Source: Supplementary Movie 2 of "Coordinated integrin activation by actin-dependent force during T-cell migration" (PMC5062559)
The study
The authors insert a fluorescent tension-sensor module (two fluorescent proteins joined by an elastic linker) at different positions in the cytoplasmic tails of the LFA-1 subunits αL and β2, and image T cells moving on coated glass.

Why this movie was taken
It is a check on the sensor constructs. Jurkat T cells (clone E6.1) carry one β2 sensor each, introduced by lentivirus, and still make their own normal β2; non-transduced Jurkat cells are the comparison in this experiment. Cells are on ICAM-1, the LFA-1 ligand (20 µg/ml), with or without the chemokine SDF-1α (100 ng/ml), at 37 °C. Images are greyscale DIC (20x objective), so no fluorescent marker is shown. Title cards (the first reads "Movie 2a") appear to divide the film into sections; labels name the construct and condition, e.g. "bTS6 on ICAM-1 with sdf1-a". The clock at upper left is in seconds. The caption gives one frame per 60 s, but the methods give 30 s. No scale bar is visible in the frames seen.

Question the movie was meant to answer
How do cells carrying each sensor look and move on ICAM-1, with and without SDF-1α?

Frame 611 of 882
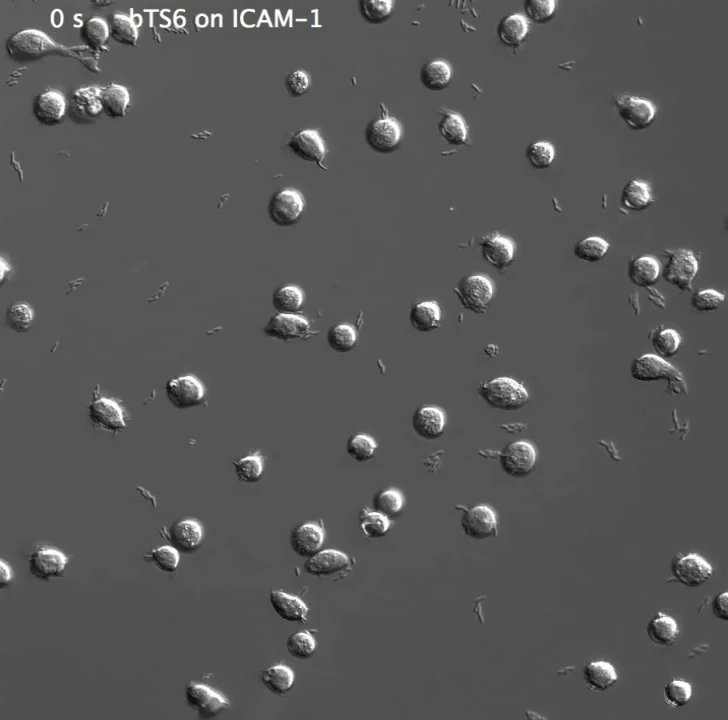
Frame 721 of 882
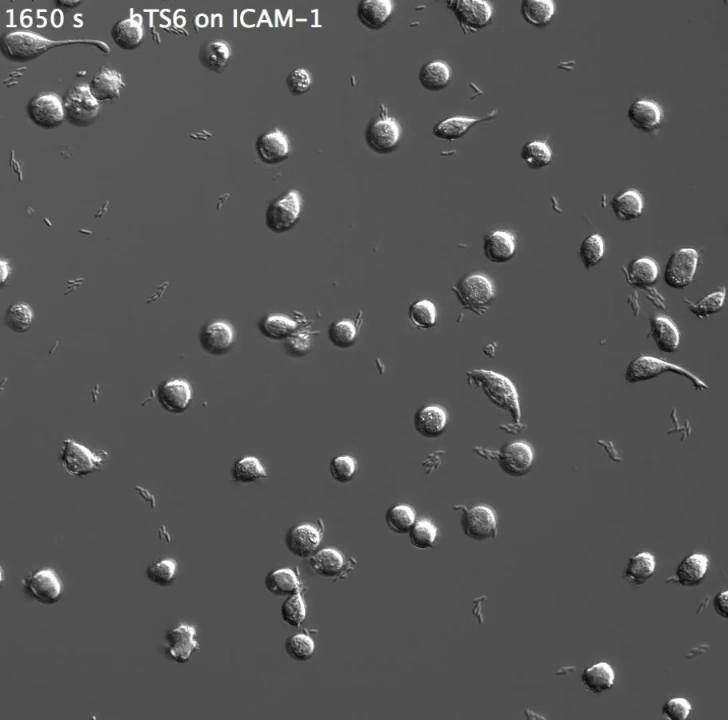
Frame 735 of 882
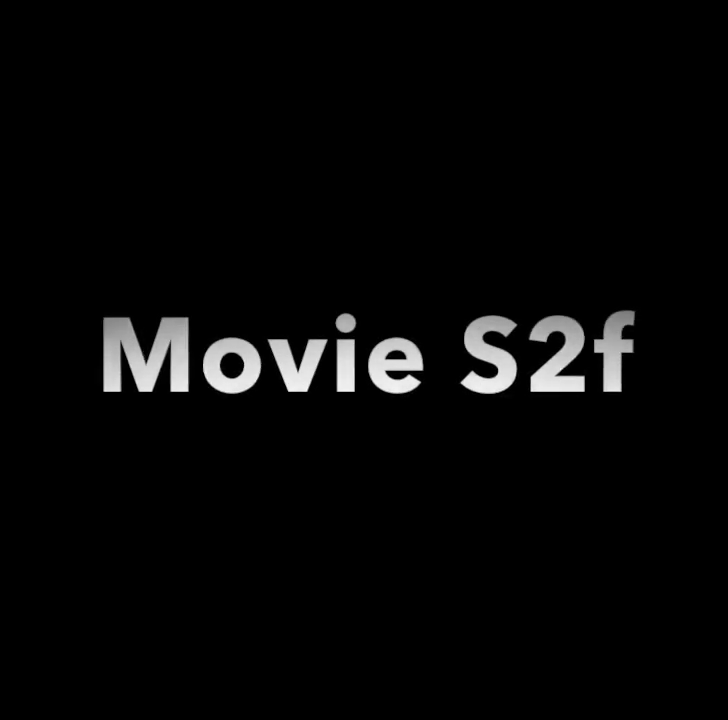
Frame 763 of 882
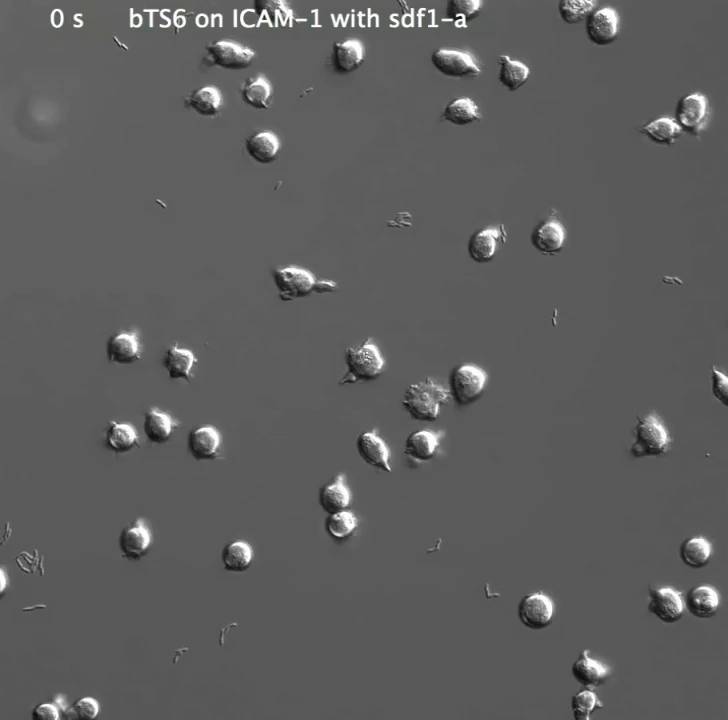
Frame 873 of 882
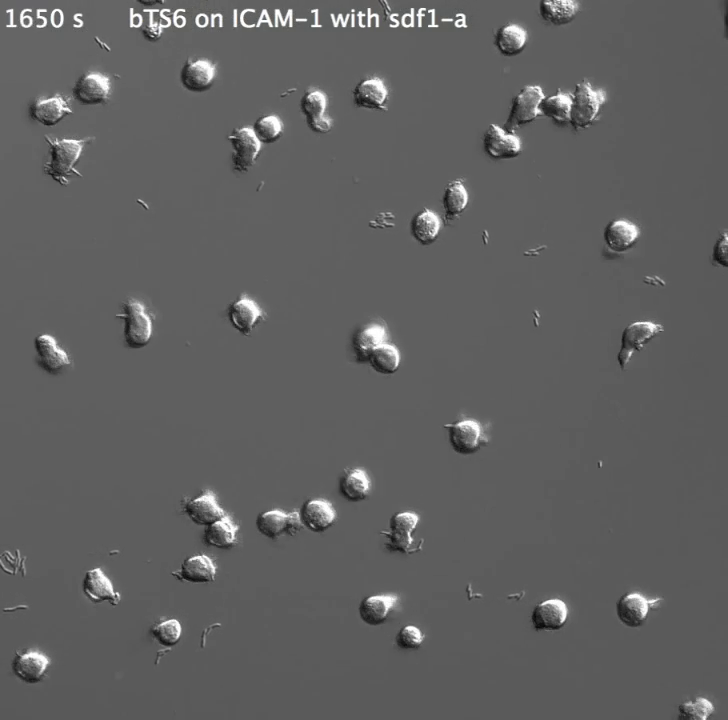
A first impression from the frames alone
BTS6 cells nearly immobile without chemokine but as mobile as bTS5 with it. Seen: most chemokine-free bTS6 cells keep their positions for 1,770 s, with typical displacement under 0.1 diameter per 300 s. Non-transduced and bTS5 cells moved about 0.3. With SDF-1α the bTS6 field reshuffles (about 0.6), matching bTS5. Inference: this insertion may make motility more dependent on CXCR4 input, for example by favouring held, non-releasing LFA-1. Culture state, firmer settling or the abundant rods could also explain it. There is one field per condition, and endogenous β2 is present.

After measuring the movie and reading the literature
Sensor-carrying T cells stall until given chemokine
In one filmed field, over half of tracked T cells carrying the bTS6 adhesion-receptor sensor stayed in place without the chemokine SDF-1α and almost none did in the field with it, a result the source paper already plots.

The cause cannot be tested in this film: it has one field per condition, chemokine was never added to a field already being watched, and every cell keeps its own β2.

What is seen is clear. Without chemokine, 38 of 68 tracks of bTS6 cells stayed within a tenth of a cell diameter per five minutes, against 6 of 44 for non-transduced and 7 of 92 for bTS5 cells. In the bTS6 field with SDF-1α, 2 of 70 did. A measure that links no tracks agrees: 56% of chemokine-free bTS6 detections were still occupied five minutes later, against 22%, 12% and, with SDF-1α, 7%. Nearly half the bTS6 tracks did move more. Drift and frozen frames do not explain the contrast.

Equality with bTS5 under chemokine is undecided here. Two measures put bTS6 lower; pooled displacement, net path and staying do not. The paper's pooled bars put it lower.

Rods are densest in the still field. Within it, cells near and far from rods were equally still and rod area did not grow. But cells near rods were slower in two other fields, so rods are not cleared in general, and a dish-wide effect is untested.

The source paper already holds the result. Figure 2b and Supplementary Figure 5 plot it, Figure 2c shows matching fields, and the text calls TS6 the most affected, suggesting inhibited uropod detachment and disturbed talin binding.

Whether the insertion makes motility depend more on CXCR4 cannot be told. The fold gain is about eleven against two and a half, but the absolute gain, about 1.9 units, matches TS5, and TS4 and TS7 behave similarly. A lost basal drive plus an ordinary chemokine gain fits equally well.

Held LFA-1 also cannot be told. About four cells trail long tails, resembling T cells with calpain 2 blocked (PMC2994845). Elongation leaned towards still cells, 6 of 26 against 1 of 20, though not significantly (p=0.12). Yet 20 of 26 still tracks were not elongated. The segmentation drops merged and large cells, so this remainder is only a hint that some cells fail to polarise.

Adding SDF-1α to a bTS6 field during imaging, in clean replicate dishes, and rescuing β2-null cells with bTS6 would decide. The finding is real in this movie and already in the source paper.

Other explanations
1. Rods or a contaminated dish (about 10%). For: rods densest here, 10.3 per 1e5 px free area vs 1.9-5.6 elsewhere. Also, cells near rods were slower in chemokine-treated non-transduced cells (15.7 vs 29.2 px, p=0.005, only 9 rod objects) and distance correlated weakly with motion in chemokine-free bTS5 (rho 0.23, p=0.028). Against: within chemokine-free bTS6, near and far were equal (2.9, n=34; 2.8, n=34; p=0.77), and 26 tracks over 60 px from a rod had median 2.5 px; rod area did not rise (5135 to 4746 px). The detector misses rods, so 'far' is approximate. A dish-wide soluble effect is untested; three experiments argue against it only if those dishes were clean, which I cannot see.
2. Culture state or firmer settling (about 8%). For: one field; sensor expression drifts in culture. Against: three experiments.
3. Effect of the transduced line rather than the insertion (about 7%): no independent TS6 line or β2-null TS6 rescue was found in what I read. TS7, also beside an adaptor site, has a similar profile, which favours a site effect, but TS4 does too and is not beside one.
4. Tracking or frame artefact (under 1%): the tracker-free measure agrees.

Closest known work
PMC5062559 (source; opened): the same effect in the same cells, plotted and partly described. Left over: only the remark that many still cells are not elongated, which is not established.
PMC2994845 (opened): blocking calpain 2 slows T cells on ICAM-1 and elongates them because LFA-1 at the rear is not released. Same: slow cells, attached tails. Differs: enzyme inhibition; no β2 insertion; no SDF-1α rescue in the passages read.
PMC8826073 (opened): kindlin-site mutation of β2 reduces T-cell adhesion to ICAM-1. Differs: adhesion and bond force, not chemokine-relieved motility.
PMC3631140 (abstract only): CBAP knockdown lowers CXCL12-induced Jurkat migration and LFA-1 adhesion. Differs: loses the chemokine response.

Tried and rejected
First segmentation gave no output; the next merged neighbours and label text; replaced by a blob tracker. First rod script failed and was rerun. My earlier statement that bTS6 is slower than bTS5 with SDF-1α in this movie is withdrawn: measures disagree. My earlier statement that roundness argues against held tails is weakened, since elongation leaned towards still cells. Rod distance did not explain stillness in bTS6 but did associate with slower motion in two other fields.

